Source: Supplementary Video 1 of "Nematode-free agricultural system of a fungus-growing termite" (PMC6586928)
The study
The termite Odontotermes formosanus grows Termitomyces fungus in its nest on gardens of partly digested plant material. The authors look for nematodes on gardens, termites and other nest-dwelling arthropods, and expose cultured nematodes to the fungus and to garden material.

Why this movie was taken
It accompanies the fungus toxicity tests. The nematode is Aphelenchoides sp., a fungus feeder. In these tests, fresh or aged garden substrate was homogenised, 0.3 g was put on a 2% agar plate (50 mm), 10 nematodes of one species were added, and locomotion and pharyngeal pumping were checked at 1, 24 or 48 h. It is not stated whether this plate held fresh or aged substrate, or when it was filmed. Single light-microscope view; no stain or fluorescent marker is mentioned. The frames carry no labels; the brown pieces are presumably garden material. No clock or scale bar; many frames are repeats.

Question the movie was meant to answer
How does the nematode move and behave around termite fungus garden material?

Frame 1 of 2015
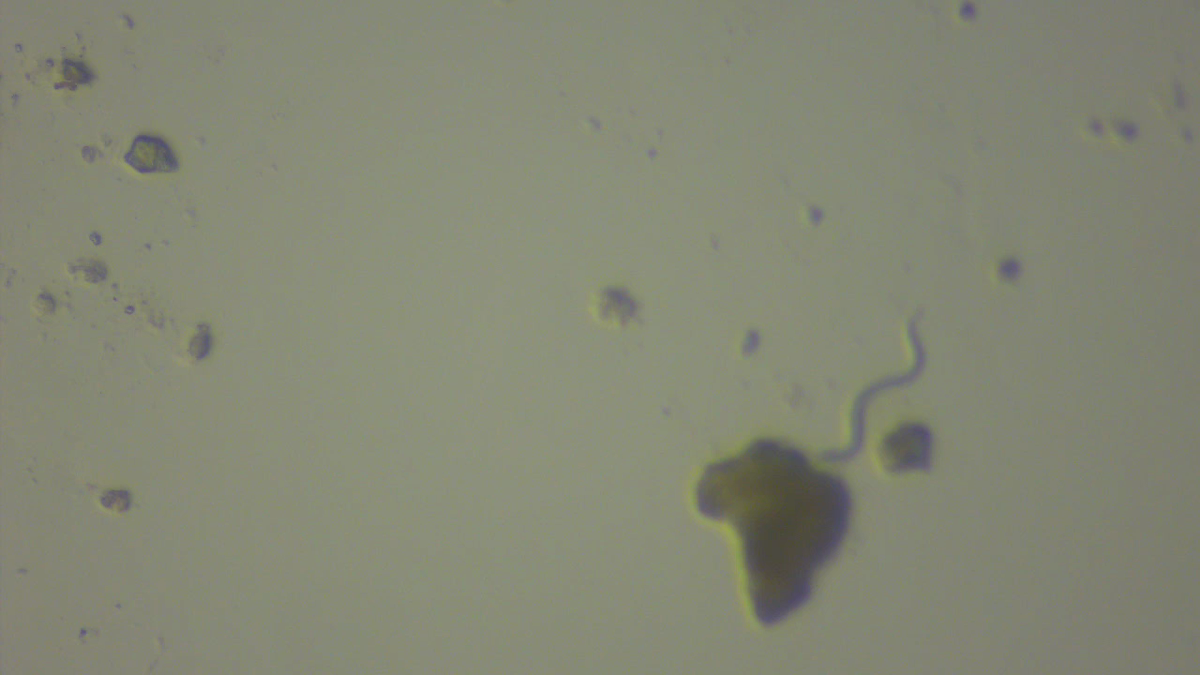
A single Aphelenchoides lies on agar beside a piece of presumed termite garden, plant matter partly digested and probably carrying Termitomyces. In this genus, the worm pierces hyphae with a hollow stylet and draws out their contents with a muscular pump in the pharynx, so the garden could be food. It could also be harmful, if the fungus or other garden microbes make compounds that disable nerve or muscle. The test asks which, by checking whether the worms still crawl and pump.

Nematodes crawl by contracting dorsal and ventral body-wall muscles in alternation against a pressurised body cavity. The bends pass along the body and push against the surface and its thin water film.

Here the worm holds several smooth, alternating bends, the posture of a crawling animal, rather than the straight, rod-like form often seen in immobilised nematodes. That suggests working muscle, but one frame cannot show that the bends travel, and a paralysed worm could also keep a curved shape. One end reaches the edge of the large fragment while the other tapers away onto open agar. Which is the head is unclear, so the worm could be probing the garden, leaving it or merely touching it. The stylet and pharynx are not resolved, so feeding cannot be judged.

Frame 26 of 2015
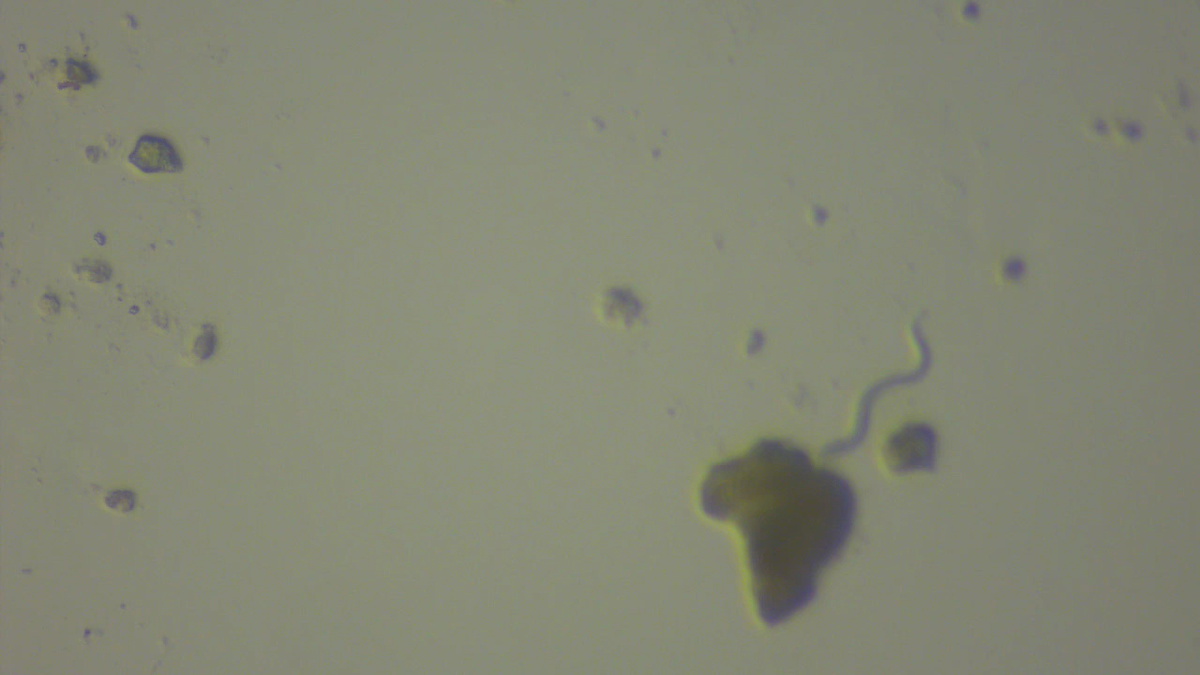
The worm is alive and its body-wall muscle is still contracting, though only near the garden. The stretch nearest the fragment changes shape: the tight bend just behind that end opens, carrying the body there by most of a body width, and the end swings from lying almost flat to a slant. The middle of the body and the far, tapered end hold their places. Everything else on the plate shifts together, so that part is movement of the plate or camera, but the bending relative to the fragments is the worm's own. This argues against the complete paralysis left open earlier.

Relaxing muscle on the inside of the bend while the opposite side shortens would straighten it this way. The change could be the start of a slow crawl or a local adjustment, since the far end has not yet moved. The worm has neither clearly left nor entered the garden. Such slow movement could mean probing, a pause or partial impairment, and pumping remains unresolved.

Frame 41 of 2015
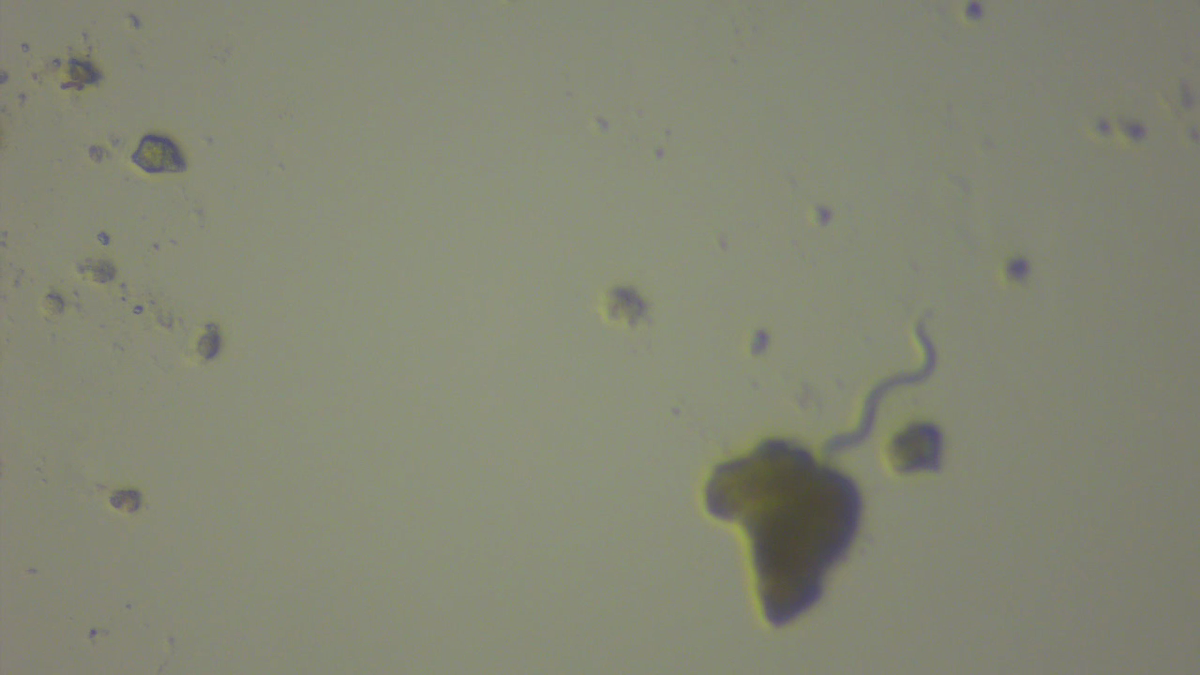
The worm is still bending its body slowly, mostly at the end beside the garden, and it is not yet travelling. That end, earlier a gentle slant, curves down into the notch at the fragment's edge, so a small new bend forms there. The next bend along shifts slightly away from the fragment, while the far bend and tapered tip hold their places relative to nearby particles.

A new bend near the garden with an older one moving away from it is what the start of a forward crawling wave would look like if the garden-side end is the head. Motor neurons would be shortening muscle on the side facing the garden while the opposite side relaxes. Local probing would look similar, because nematodes can bend the head while the rest of the body stays still. Both make a head at the garden somewhat more likely, though the tail can also bend and the tip blurs into the fragment's edge. Whether the stylet is working remains unknown, and slow activity alone does not show toxicity.

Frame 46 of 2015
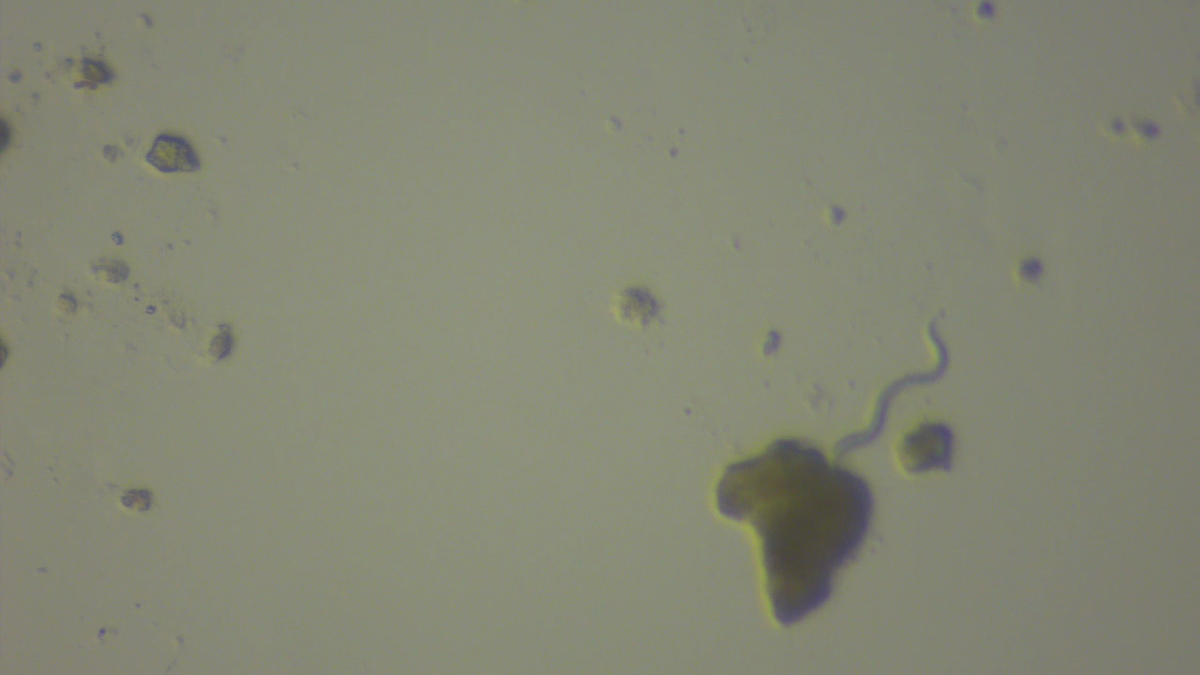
The worm continues the small bend it had begun at the garden, and the rest of its body is almost still. The garden-side end curls at most slightly further down into the notch of the fragment, making the arch just behind it a little more distinct. Once the drift shared by all the particles is allowed for, the middle bends and the far tip keep nearly the same shape and place.

Muscle on the inside of that arch is probably shortening a little more, while muscle farther along holds its existing curves. So far this fits local probing, or a pause with one end active, better than crawling, because the far end has not moved toward the garden. The first step of a slow forward crawl is still possible. If this end is the head, the worm may be testing the garden surface, but the tip is too indistinct to show stylet thrusting or pumping. Slow local movement shows some working muscle, not whether the garden is harmful.

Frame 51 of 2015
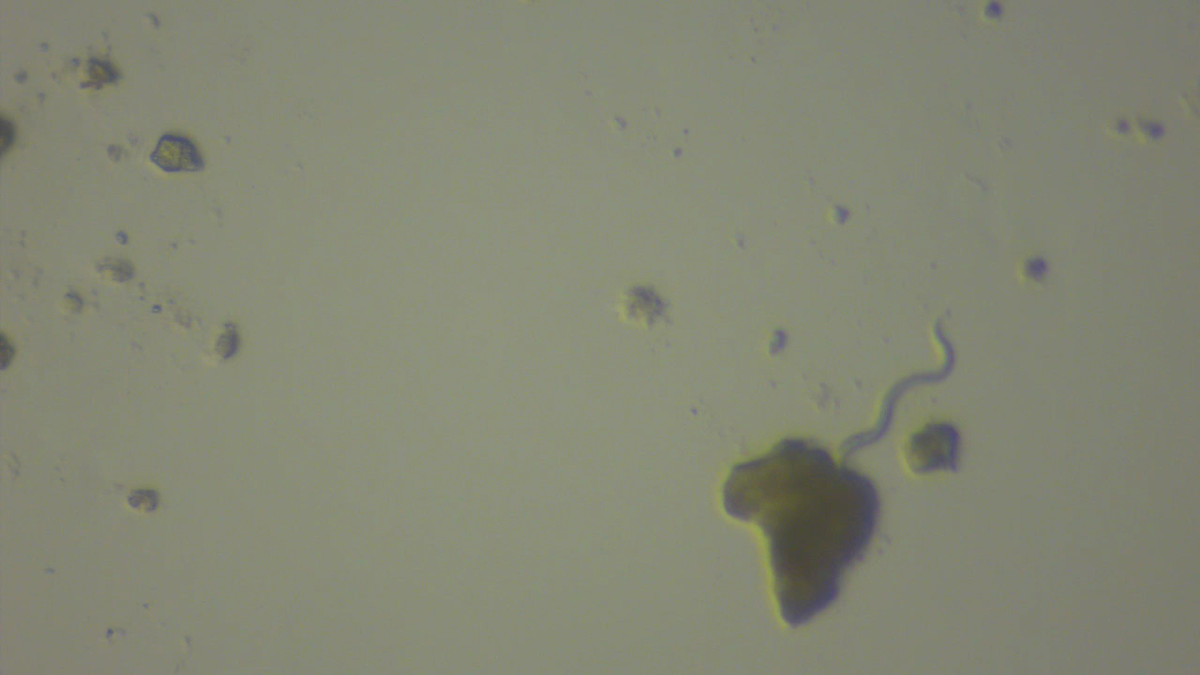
The worm is nearly still, holding its body bends while its garden-side end stays tucked into the notch of the fragment. At most, the small arch there steepens slightly, too little to call a new movement. Once the shared drift is removed, the middle bends and tapered far tip have not moved relative to nearby particles, so the worm has neither advanced nor backed away.

With the far end in place, nothing here shows forward travel. The fixed bends alone would not rule it out, because a nematode with good grip slides through its own curves. Steady, low-level muscle activity could hold this posture, but inactive muscle on a surface that grips the body could leave the same shape. In plant- and fungus-feeding nematodes, a still body with the head held at one spot can accompany probing or feeding. That is only a possibility here, because neither the head nor the stylet is resolved. A brief pause is not evidence of toxicity.

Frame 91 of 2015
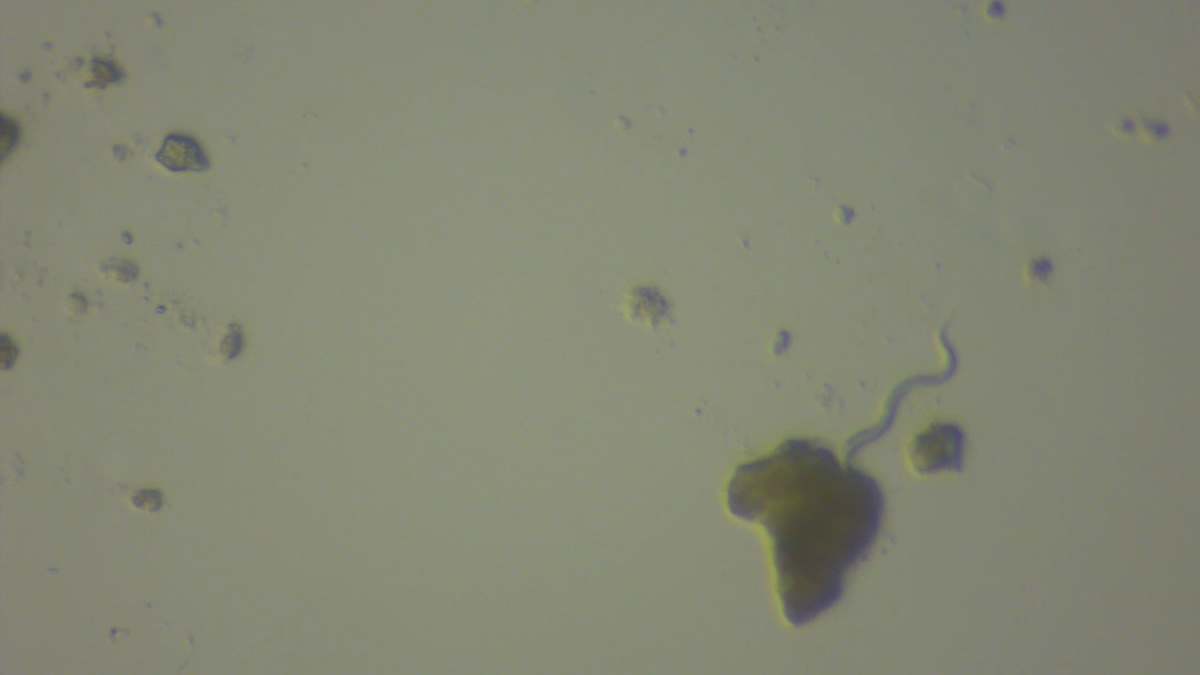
The worm is now beginning to creep toward the garden while it still bends there. Over this longer interval the tapered far end slides in by roughly half a body width along its own curve, and a little less body shows outside the fragment. The middle curves nearly keep their places, as they would if the body were slipping through them. The arch beside the fragment becomes slightly taller, and the end beyond it drops steeply into the notch. The stillness at frame 51 was therefore a slow phase rather than a stop.

Muscle on the inner side of the garden arch is probably still shortening, while muscle at the far end changes side as the last bend moves along it. If the thin far tip is the tail, the worm is easing its head against or under the fragment; the distance is small, so this is a first sign of forward travel and not yet an established crawl. Sustained contact fits probing or feeding, yet sluggishness from garden compounds could look similar; stylet thrusts and pumping remain unresolved.

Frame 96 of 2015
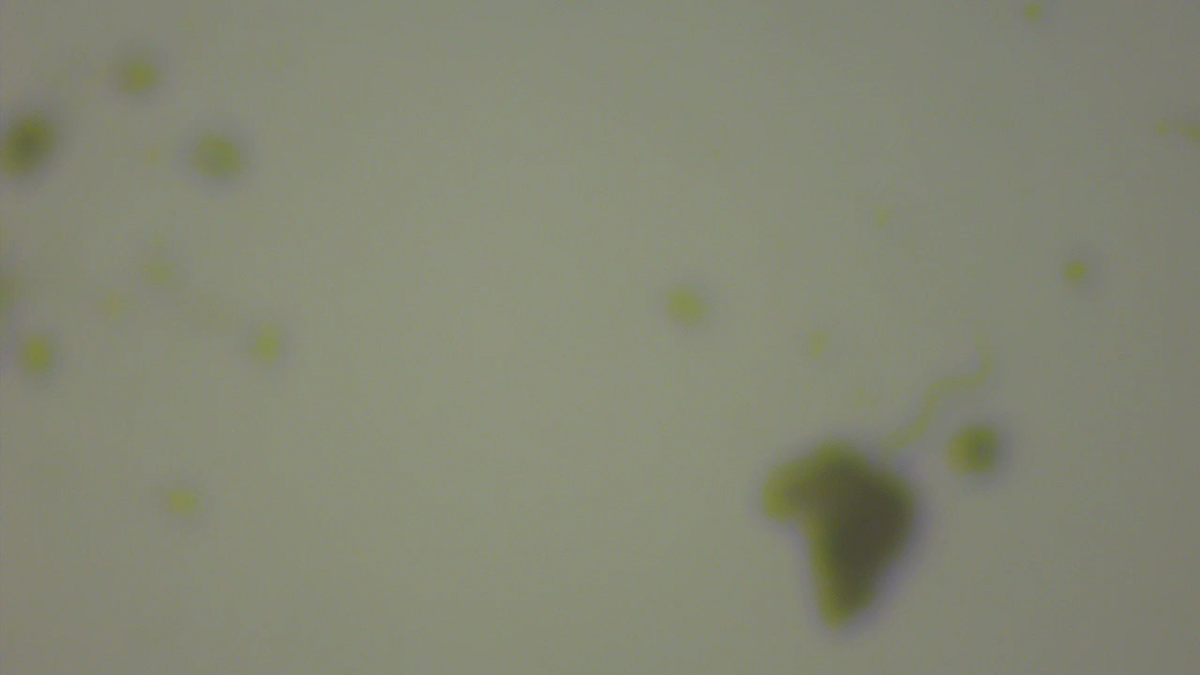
The worm shows no detectable change in behaviour over this short interval: it keeps the same series of bends and stays at the garden fragment. The whole plate has shifted and gone out of focus, so the worm's thinner, fainter look is optical and does not mean that it shrank, lost its contents or burrowed into the agar. Allowing for the shift, its middle bends and outer curve keep their places relative to the large fragment and the smaller piece beside it.

The worm has therefore probably not crawled away or pulled itself further into the notch, which fits the slow, local activity seen so far. A small movement of the garden-side end or the fine far tip would be lost in the blur, so this is not evidence that its muscles have stopped. Probing, feeding, resting and partial impairment all remain possible, and pumping cannot be judged.

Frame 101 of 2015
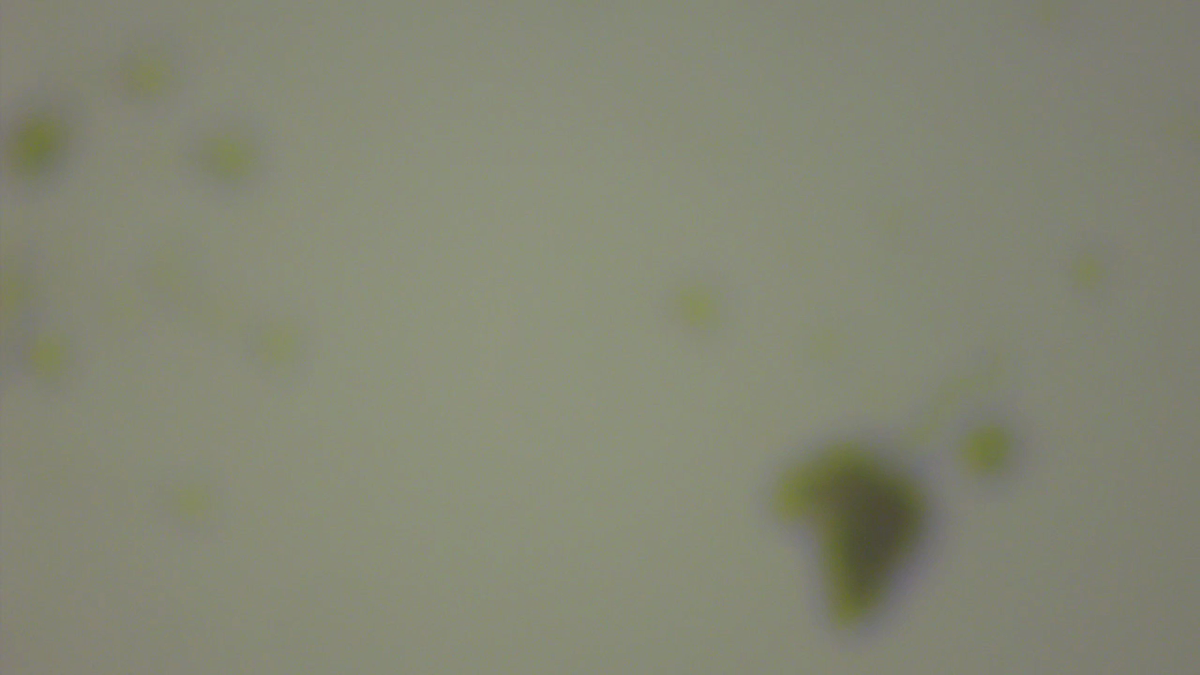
The worm shows no behavioural change that can be read here: it is still beside the garden fragment, along the same overall path. The view has gone further out of focus, and its thin body nearly merges with the agar. Measured against the large fragment and the small piece next to it, which drift together, the faint middle of the body keeps its place, so the worm has probably not crawled off or drawn itself along the fragment's edge.

The garden-side end and the tapered far tip, where the earlier slow bending occurred, can no longer be followed, so their muscles could be contracting or resting. The apparent smoothing of the bends comes from the blur and should not be read as muscle relaxing or the body going limp. This interval therefore adds nothing for or against feeding or toxicity.

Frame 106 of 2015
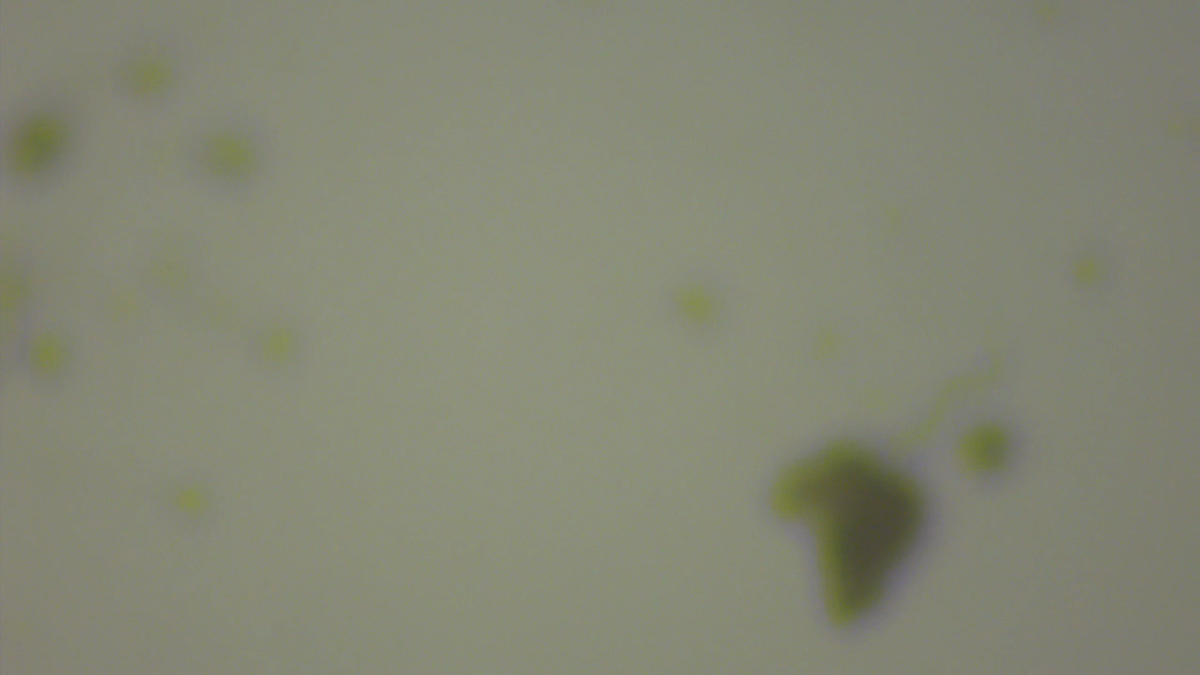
The worm has kept its place and its bent posture through the blur, with no new movement that can be separated from the returning focus. As the view partly sharpens, its body reappears as a series of alternating bends running from the edge of the garden fragment, past the small neighbouring piece, to the thin far tip, which again turns away from the garden. This supports the earlier reading that the apparent smoothing was optical: the worm neither straightened nor crawled off.

Body-wall muscle could be holding these curves with little change, or the worm could be resting in a shape kept by the grip of the water film, so posture alone does not separate a quiet worm from an impaired one. The end at the garden still fades into the fragment's edge. Whether it is still bending into the notch, as it was before the blur, cannot be judged, and neither can feeding or pumping.

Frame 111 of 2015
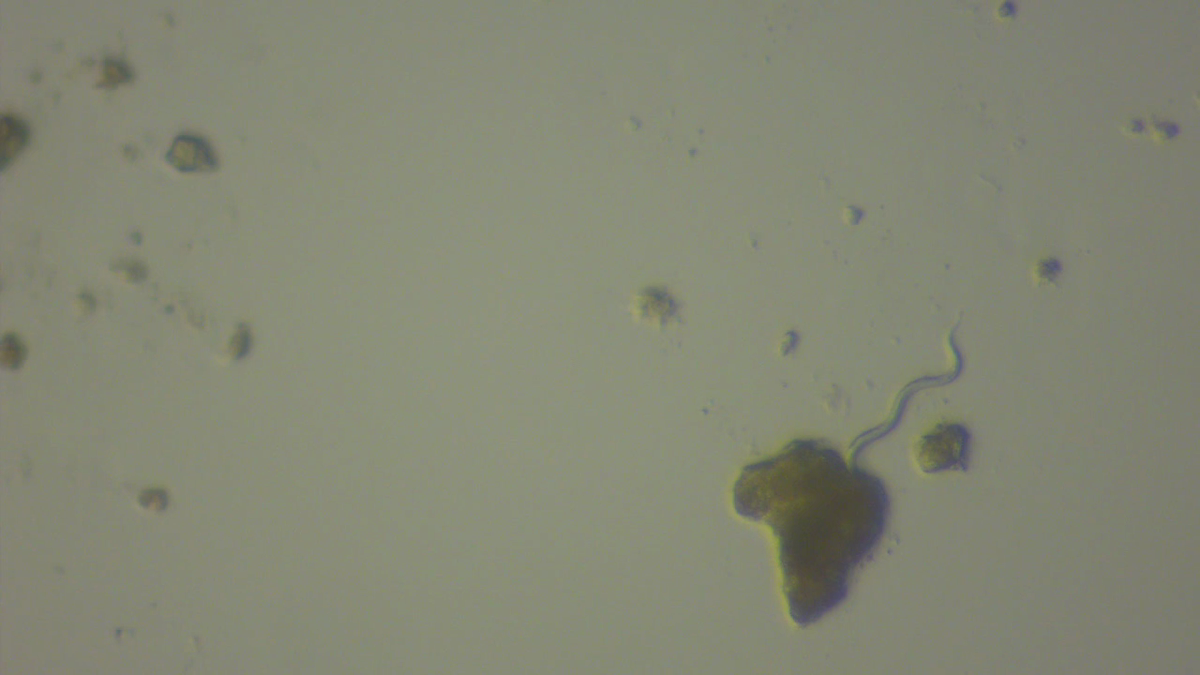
The worm is still at the garden after the blurred stretch, and its behaviour has not visibly changed. As focus returns, its body still enters the notch of the fragment over the small arch and runs out through the same alternating bends past the neighbouring piece. Compared with the last clear view, the tapered end has crept in by no more than about a quarter of a body width, so the worm has neither withdrawn nor clearly advanced, though very slow creeping could be continuing.

The clearer view adds some anatomy. The free end narrows gradually to a very fine point, while the other end meets the fragment without such a taper showing. Described Aphelenchoides have a rounded, flattened lip region and a conical, tapering tail (PMC11206008), so a head at the garden is more likely, though its tip is hidden at or under the fragment's edge. Prolonged contact there would suit a fungus feeder probing for hyphae, but a resting or sluggish worm could hold the same place, and stylet and pharyngeal pumping are still not resolved.

